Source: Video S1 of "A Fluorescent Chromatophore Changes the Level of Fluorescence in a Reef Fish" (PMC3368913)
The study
The authors examine red-fluorescent cells in the fins of the pygmy coral reef goby Eviota pellucida. They cut off fins, place them in a flow chamber in physiological saline, then replace the saline with test solutions (high potassium, high potassium plus lidocaine, noradrenaline, the hormones MCH or α-MSH, or plain saline) to ask whether nerves or hormones act on these cells.

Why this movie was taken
It shows a piece of fin tissue with many fluorescent cells in the high-potassium treatment (50 mM KCl instead of 2.7 mM), which is meant to trigger action potentials in neurons. The red-orange signal is the fish's own natural fluorescence; no dye or label is described. Fluorescence microscopy, blue-green excitation (filter at 495 nm), emission filter 590-660 nm. Single panel. Per the methods, stills were taken every 5 s, starting directly after the saline was replaced; playback is accelerated 35 times. No clock is printed. The white bar is 100 µm. Which fin is shown is not stated.

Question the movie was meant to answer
Does the fluorescence in the fin cells change under high-potassium saline, and if so how, where and how fast?

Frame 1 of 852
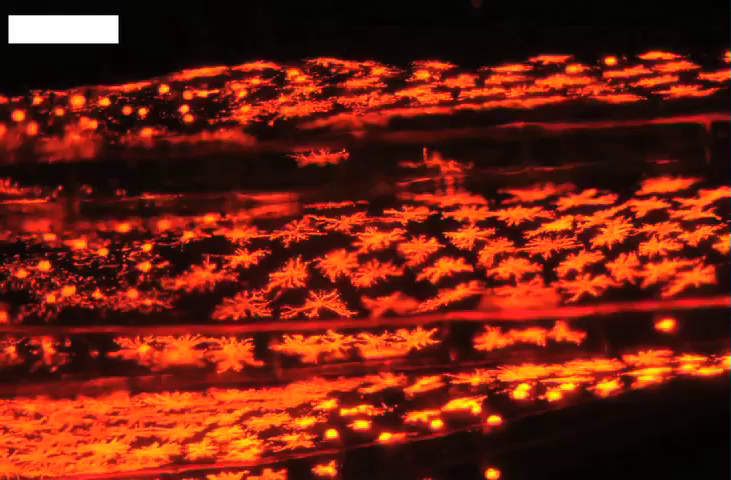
These fin cells are chromatophores whose fluorescent pigment fills branched arms, and most now hold it dispersed: between the fin rays they appear as stars about 50-70 µm across, lit out to the arm tips. The long, dim bands running between the cell fields are probably the bony rays and their edges, with the chromatophores lying in the skin over and between them. In other fish chromatophores, pigment organelles travel along microtubules, outward by kinesin when cAMP is high and inward by dynein when it falls, while the cell outline stays largely fixed. Sympathetic endings commonly drive the inward move by releasing noradrenaline onto α2-type receptors. The severed fin has lost its input from the brain, but cut axons and terminals can still release transmitter, so 50 mM potassium should depolarise them and test that link; a direct effect on the chromatophores also has to be considered.

The starting state is mixed. In two patches at one end of the piece and along one fin margin, cells already show compact bright spots of about 10-15 µm, and in the patches fine specks are scattered around them, suggesting pigment gathered centrally with some left in the arms. Whether this is early response, since recording begins after the exchange, or prior state cannot be told from one frame.

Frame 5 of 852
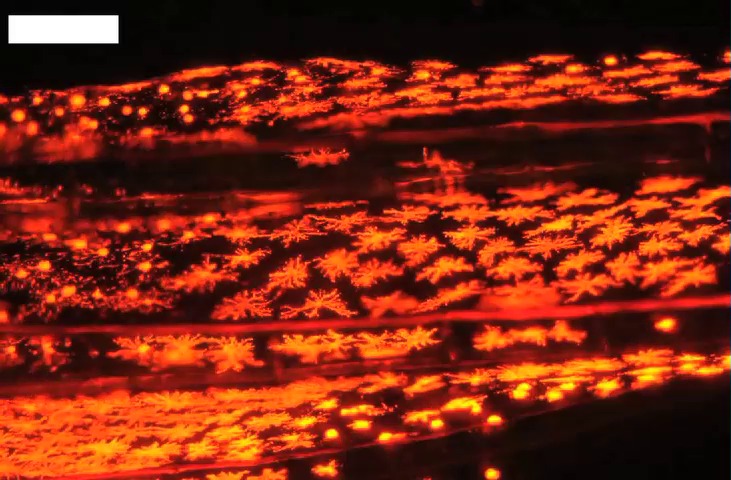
The chromatophores hold their pigment where it was: the star-shaped cells between the rays are still filled to the arm tips. In the patches with compact bright spots, the surrounding specks have neither drained inward nor spread back out.

This is weak evidence about the nerves. With stills taken every 5 s and playback at 35 times, these few video frames probably span only one still or the step to the next, so about 5 s at most. Potassium must first diffuse through the skin and depolarise the cut axons or terminals. Any transmitter released must then act on the chromatophores through second messengers before motors move the pigment, and in other fish chromatophores aggregation usually takes tens of seconds to minutes. A lag is therefore expected, and whether the compact cells are early responders or were already aggregated remains open.

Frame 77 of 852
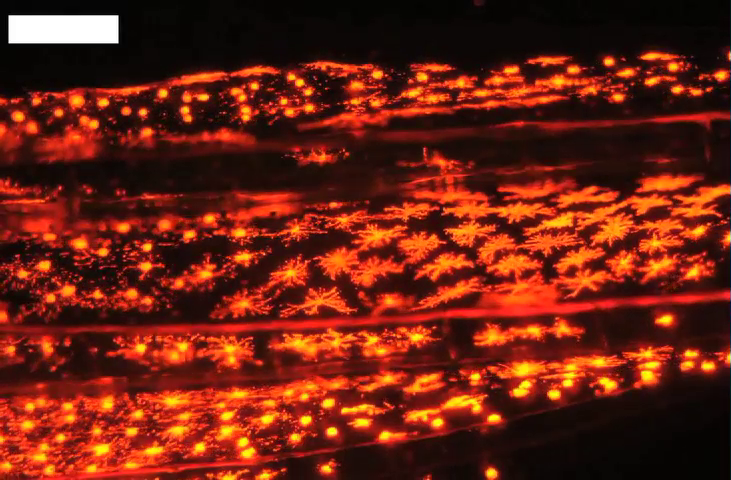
The chromatophores are now drawing their pigment inward, cell by cell. Along both outer margins, arms that were filled have dimmed to specks while compact bright centres have appeared. The centres brighten as the arms empty, so pigment is being moved, not bleached, probably by dynein along microtubules. The interval is about 1.5 minutes. Cells beside the initially compact patch on the upper margin are condensing within about 20-30 s; the opposite margin, the cells between the rays and the far end of the central field follow at roughly 50-90 s. The lag for potassium entry, transmitter release and signalling is therefore short in some cells and longer in others.

The response is staggered. It spreads from the compact patches into adjacent stars, and cells inside the central patch keep emptying their own arms, which supports those cells being early responders rather than cells at rest. Within the central inter-ray field most stars are still filled, but cells at the far end have begun condensing, and those between the rays show bright centres with arms still lit. Uneven potassium access or innervation could explain this patchiness. The frames cannot separate nerve-released noradrenaline from direct depolarisation of the chromatophores; the lidocaine condition tests that.

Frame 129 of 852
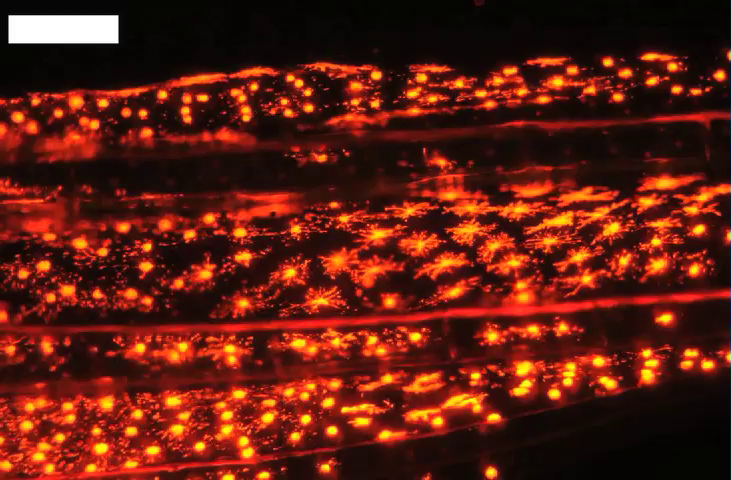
The response has now reached the central inter-ray field, where most stars that were still filled are emptying their arms. Over about 60 s, the arms thin and break into rows of specks while bright centres emerge. The field condenses from both ends, beside the compact patch and at the far end, and the stars in the middle are last. Specks left out at the former arm tips suggest that the cell arms stay in place and pigment travels inside them, with some organelles lagging or pausing on the microtubules.

Chromatophores along the margins and between the rays, many of which started earlier, are closer to finished: many are compact spots with only sparse specks around them. A few neighbours lag: elongated filled cells near one margin barely respond, and one or two mid-field stars have only begun to shorten their lit arms. Cells so close together should meet similar potassium, so differences in innervation, receptors or signalling probably contribute, although local access through the skin could still vary.

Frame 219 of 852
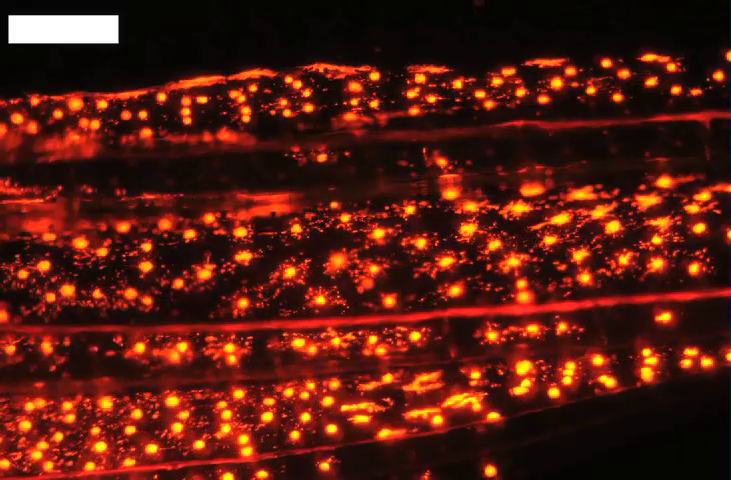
The central inter-ray chromatophores have now largely completed aggregation, so the response has reached most cells in the piece. The interval is about 1.75 minutes. Most arms empty in its first half, leaving bright, compact centres; later change is slower, mainly thinning of the remaining specks. This fits fast bulk transport toward the cell centre, probably by dynein, followed by slow retrieval of stragglers that pause or lose their motor attachment. Specks still ring many centres at former arm positions, further evidence that the arms stay extended.

Elongated cells beside the ray at the far end of the field lag, with bright centres but arms still partly lit. A few along both margins remain largely filled. The blurred mid-field star, which had only begun to respond, has drawn most of its arms into a rounded body with a short fringe, and its neighbour has condensed to a bright centre ringed by specks. Some apparent non-responders were therefore only late. The movie alone still cannot show whether slow cells lack nerve input, receptors or potassium access.

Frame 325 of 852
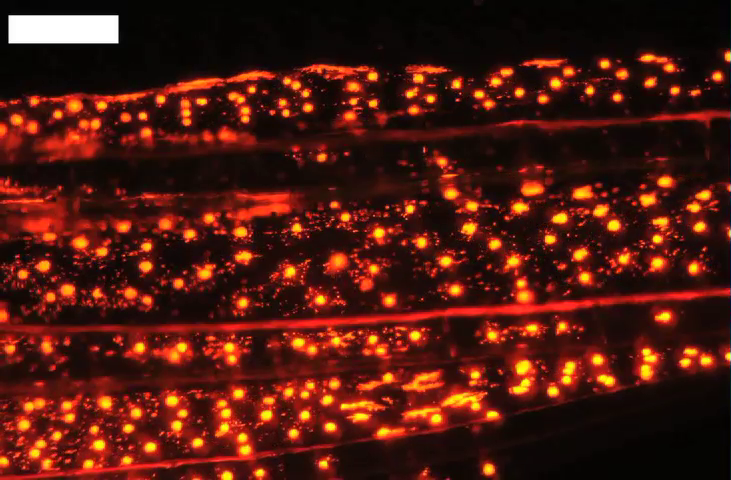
The lagging chromatophores beside the ray, at the far end of the central field, have now finished aggregating: arms still lit at the start empty and the pigment packs into compact centres. In one of them the lit outline narrows from about 28 to 15 µm. Most of this happens in the first half of an interval of about 2 minutes, then slows to a thinning of specks. These cells were therefore slow, not unable to respond; later transmitter arrival or weaker signalling could explain that. The blurred mid-field cell also loses most of its remaining fringe and rounds up, so it too has aggregated.

Cells that aggregated earlier hold their pigment centrally, with no visible re-dispersal. The inward drive thus outlasts transport, perhaps because continued depolarisation sustains transmitter release, or because cAMP stays low.

The elongated filled cells near the lower margin barely change, although compact neighbours lie beside them. After about 6.3 minutes, simple delay or poor potassium access becomes less likely; missing innervation, receptors or working transport are candidates.

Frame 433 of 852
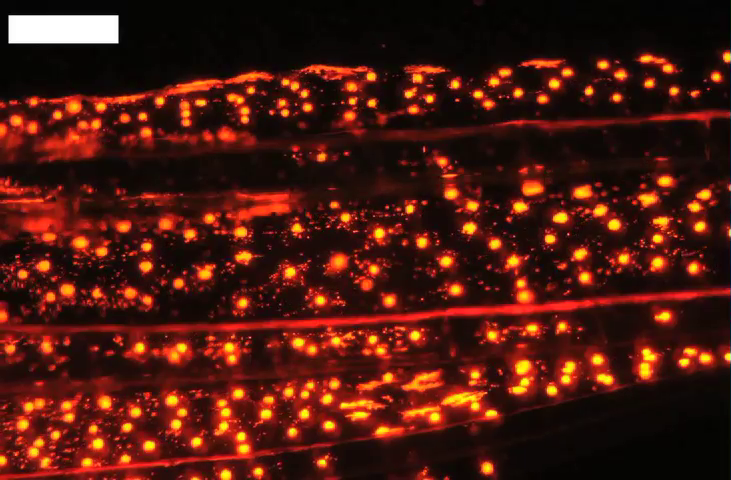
Nearly all the chromatophores now hold a steady aggregated state. Over about 2 minutes, the compact centres keep their size and place, while the outlying specks thin only slightly. Many of these specks stay put, so this pigment is probably no longer carried efficiently by dynein; it may be detached from microtubules or held by actin, as pigment organelles can be in other chromatophores. One cell beside the ray at the far end of the central field, compact at the start, has begun to widen, from about 15 to 18 µm; this is small and could be the first outward movement of its pigment.

The plateau has persisted with high potassium presumably still present. Nerve terminals may still be releasing transmitter, but the pigment could also stay central simply because nothing is raising cAMP to drive it outward. Watching the hold alone cannot separate these; washing back to normal saline could test whether the state is reversible.

The elongated filled cells near the lower margin, and similar streaks along the upper edge, still keep their pigment spread after roughly 8.4 minutes. This strengthens the case that they are unresponsive to this stimulus, or possibly a different cell type, rather than late.

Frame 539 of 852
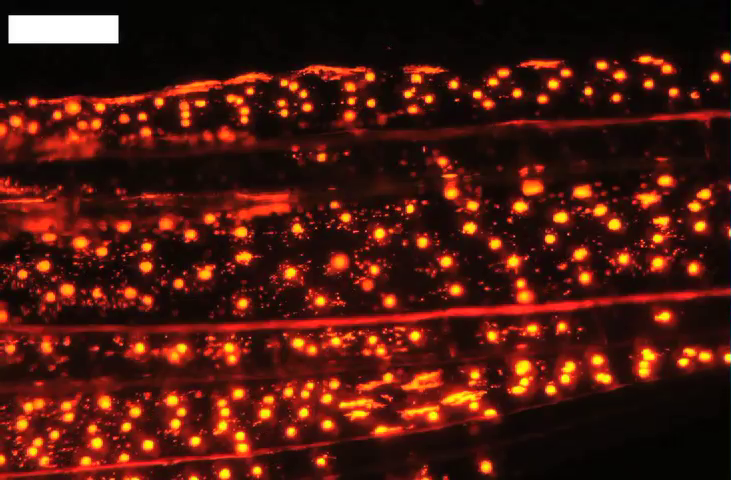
Nearly all chromatophores stay aggregated over another 2 minutes, but one is sending its pigment back out. This cell, beside the ray at the far end of the central field, widens from about 18 to 22 µm and grows short lit projections on several sides while compact neighbours keep their shape. Pigment is therefore re-dispersing in a cell that had aggregated, which shows that its transport still works in both directions. Failing transmitter supply, receptor desensitisation or recovering cAMP in that cell could each explain it; the movie does not report which.

Elsewhere the centres keep their size, no arms refill, and most outlying specks remain at their former arm positions, with a slight further thinning. For most cells, aggregation is not a brief twitch that decays as the first burst of transmitter is used up. Either terminals keep releasing enough to hold cAMP low, or the packed pigment stays put without continued input. The dim rays hold nearly constant brightness, so bleaching is slight.

The elongated filled cells near the lower margin and the streaks along the upper edge are still unchanged at roughly 10.5 minutes, so slow potassium entry is now an unlikely explanation for them.

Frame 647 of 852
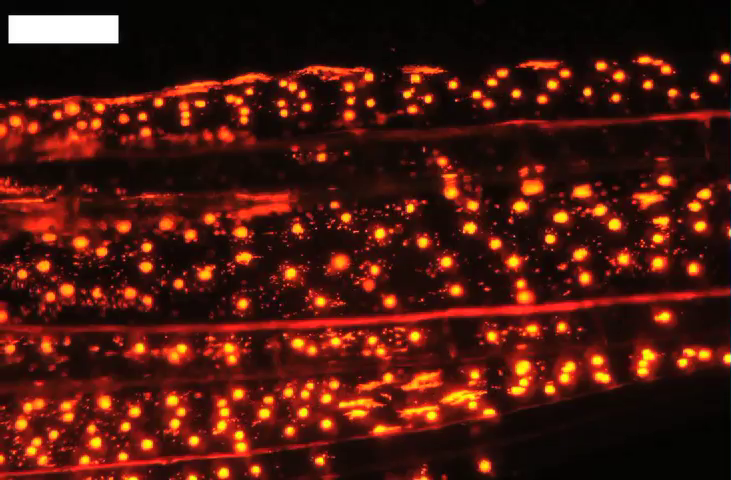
The re-dispersing chromatophore beside the ray, at the far end of the central field, now has clear lit arms again: over about 2 minutes it stretches from about 22 to 28 µm, with its fluorescent area up by roughly a fifth. Its neighbours stay compact, so this is a change within one cell, not a wave of re-dispersal, and a general loss of the stimulus is unlikely. Weaker or failing nerve input to that cell, or its own signalling, could explain it.

Across the rest of the piece the centres stay compact, and most individual specks hold almost the same positions around them, with only about one in sixteen lost. This stranded pigment is being cleared very slowly at most, which fits organelles tethered or detached from their tracks, though the movie cannot show which.

The elongated cells near the lower margin keep their pigment spread and their outlines unchanged at about 12.6 minutes, even with aggregated cells directly beside them. I would now treat them as unresponsive to this treatment, whether from missing innervation, receptors or motile pigment, or because they are a different cell type.

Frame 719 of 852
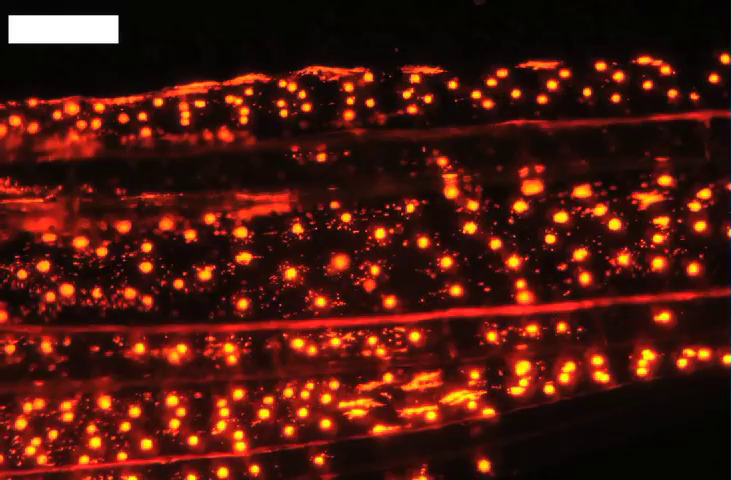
Nearly all chromatophores remain aggregated over another 1.4 minutes, while the one re-dispersing cell beside the ray continues slowly. Its fluorescent area rises by a little under a tenth and faint pigment appears further out along one arm; its spread is now about 29 µm, still short of the outline it filled before treatment. Outward transport here is slower than the earlier inward sweep, as if the aggregating drive has weakened in this cell rather than been replaced by a strong dispersing signal.

Elsewhere no arms visibly refill, and most of the same specks sit in nearly the same positions. Organelles floating freely in the arms should jitter or drift over this time, so the stranded ones are probably held, perhaps by actin or stalled on microtubules, though stills at this resolution could miss small movements.

The elongated cells near the lower margin and the streaks along the upper edge are also unchanged at about 14 minutes. The long hold shows that aggregation is stable in most cells, but it cannot say whether ongoing transmitter release, direct depolarisation or simply the lack of a dispersing signal maintains it.

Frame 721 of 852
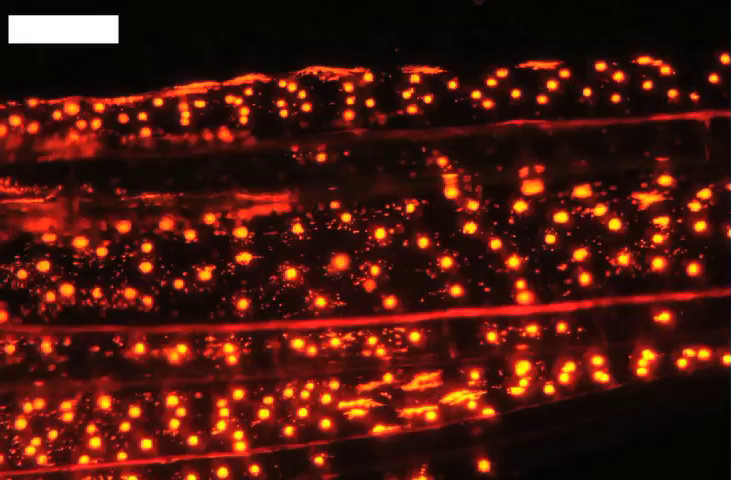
The chromatophores keep their states: most remain aggregated, the one re-dispersing cell beside the ray keeps its part-filled arms, and the specks and the spread pigment of the elongated cells near the lower margin look the same. These two video frames span only about 2.3 s, less than the 5 s between stills, so at most one new still separates them.

This interval therefore adds almost nothing to the case for a stable hold or for tethered specks, both of which rest on the preceding minutes. It shows only that no abrupt, general re-dispersal begins here. The single cell that is re-dispersing takes minutes to refill its arms visibly, so its progress, or a similar reversal just starting elsewhere, would be too small to see over so short a time.

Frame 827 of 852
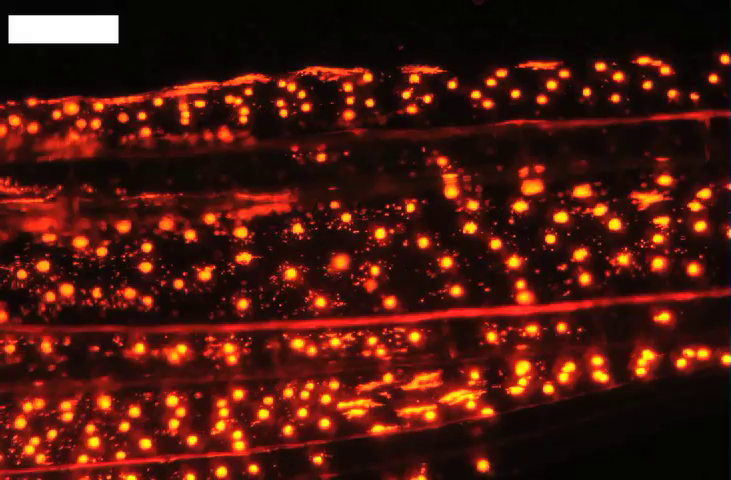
Nearly all the chromatophores hold their pigment aggregated for another 2 minutes, with no late responders and little clearing of the stranded specks. The exception is still the one cell beside the ray at the far end of the central field. Its fluorescent area grows by about 7%, more slowly than before, and it has now regained roughly half the area it lost on aggregating, so its re-dispersal is partial and levelling off. The elongated cells near the lower margin also stay spread at about 16 minutes. Most cells finished aggregating within roughly 6 minutes, so they have now held that state longer than they took to reach it.

For the fish, such a change would shrink the fluorescent area of each cell and open dark skin between cells, so the fin could alter its fluorescence without making or destroying pigment. That use is inferred, because potassium is an artificial stimulus.

The dim specks and rays stay steady, so bleaching is not visibly eroding the signal in this plateau. Whether nerves drive the response still rests on the lidocaine and noradrenaline tests.

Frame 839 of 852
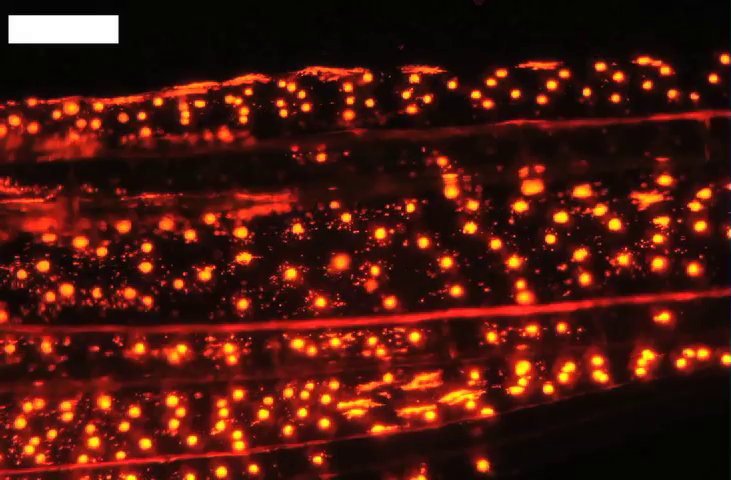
Nearly all chromatophores stay aggregated, and no cell visibly changes state: the centres remain compact, the stranded specks keep their places around them, the one re-dispersed cell beside the ray keeps its part-filled arms, and the elongated cells near the lower margin keep their pigment spread. The interval is only about 14 s, or roughly three stills. That is enough to rule out a sudden, widespread re-dispersal, but too short to exclude a slow one that is just beginning.

This adds almost nothing to the case for a stable hold, which rests on the preceding minutes. The single re-dispersed cell shows that pigment can move back out while high potassium is presumably still present, so at least in that cell the aggregated state is not permanent. For the other cells, with no return to normal saline in view, the movie cannot tell a maintained signal, such as continued transmitter release keeping cAMP low, from pigment that simply stays packed, or from cells left unable to re-disperse.

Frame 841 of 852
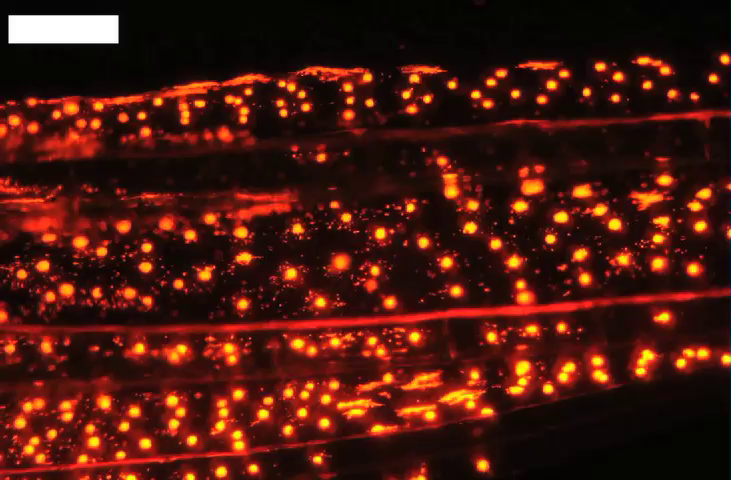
The chromatophores keep their states, and no cell visibly changes: most centres stay compact and the elongated cells near the lower margin keep their pigment spread. These two video frames cover only about 2.3 s, so at most one new still separates them. That is too short to show even the start of slow re-dispersal. Faint specks look slightly crisper, but this is probably video compression rather than pigment re-entering the arms, since they appear at existing positions.

One cell beside the ray, at the far end of the central field, still has a jagged, spread outline among compact neighbours. It is not an incomplete aggregator or a non-responder: it had packed into a compact centre and then slowly refilled part of its arms. A cell-specific loss of the aggregating signal, or recovery of outward transport, is the likelier reading, but this interval adds nothing to separate those.

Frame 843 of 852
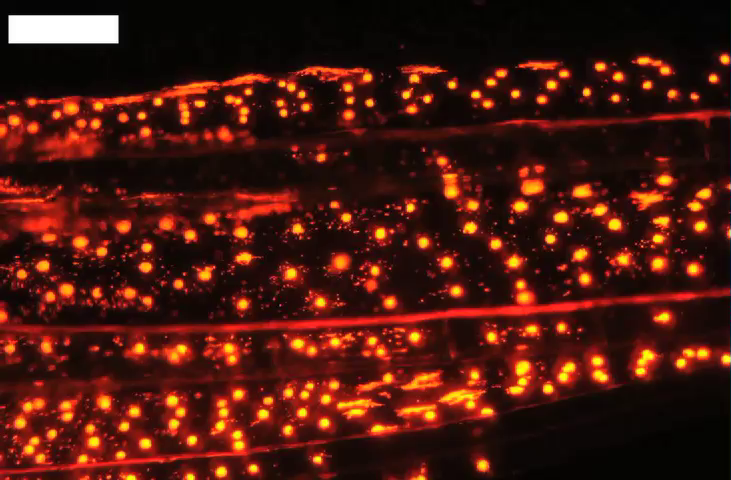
Nearly all chromatophores stay aggregated, and no cell visibly changes state: the compact centres, the specks stranded around them, the part-filled arms of the re-dispersed cell beside the ray and the spread pigment of the elongated cells near the lower margin all match the previous frame. The two video frames again span only about 2.3 s, with at most one new still, so they add nothing to the case for a stable hold and could not reveal a slow reversal just beginning.

Aggregation is not equally complete in every responding cell. In the central inter-ray field, a few centres still carry short lit stubs, one forked and one drawn out into a thin line, while neighbours are smoothly rounded. Some pigment has probably jammed or stalled at the base of these arms, although an overlapping cell could look similar.

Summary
The goby's fin chromatophores change how much of each cell fluoresces by moving pigment within branched arms. At the start most cells between and over the rays were filled to the arm tips, though two patches and part of one margin already held compact spots. Times assume 30 frames per second, which fits the 5 s stills and 35-fold acceleration. Pigment began gathering at cell centres within about 20-30 s beside the compact patches, and by about 50-90 s along the other margin, between the rays and at the far end of the central inter-ray field. That field condensed from both ends, its middle last, mostly between about 2 and 4 minutes. Most cells were aggregated by 4-5 minutes and laggards by about 6. Arms dimmed as centres brightened, leaving specks along former arms, so pigment probably travelled inside fixed arms, as dynein carries it in other fish chromatophores. Nearly all cells then held the aggregated state to the end, about 16.6 minutes. One clearly re-dispersed: from about 7.5 minutes it slowly refilled part of its arms. A few elongated cells never responded. Nerve-released noradrenaline lowering cAMP is the likely trigger, but is inferred.

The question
The movie answers whether, how, where and how fast clearly for this piece, but the cause only partly. Under high potassium, fluorescence changed from spread stars to compact spots in most chromatophores, in all fields between and over the rays, starting within about 0.5-2 minutes and largely complete by 4-5. Frames 1 and 219 show the change, frames 25, 77 and 129 its staggered course, frames 539, 827 and 843 the hold, and frames 325, 539 and 843 the one cell that re-dispersed. Fluorescence was redistributed; total emission was not measured. The movie has no saline control, lidocaine block or washout, so it cannot separate nerve action from direct depolarisation, or show whether most cells can reverse. Compact cells in frame 1 may predate treatment.

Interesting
One chromatophore beside a ray aggregated to about 15 µm, then spread again to about 29 µm over some 9 minutes while its neighbours stayed compact. I am confident it re-dispersed; why is a guess. Exhausted transmitter, receptor desensitisation or a dispersing signal in that cell are candidates. Longer recordings, adding fresh noradrenaline or imaging cAMP would separate these.

Elongated cells near one margin stayed spread beside aggregated neighbours. They may lack innervation, receptors or transport, or be another cell type. I am confident they did not respond, but unsure why. Applying noradrenaline to the same cells, then staining for nerve fibres and receptors, would help separate these.

Stranded specks persisted, especially in the initially compact central patch, while many around other cells cleared between frames 219 and 539. Some organelles may be held by actin or detached from microtubules. Their persistence is clear; the mechanism is a guess. High-speed tracking with actin or microtubule drugs would test it.

Aggregation was staggered and began beside already compact cells. This could reflect potassium access, local innervation or transmitter released by cutting. I am confident of the stagger, less of any spatial rule. Recording before the exchange, tracing potassium entry with a dye and mapping nerves would test these; an α2-blocker would show whether adrenergic signalling is required.

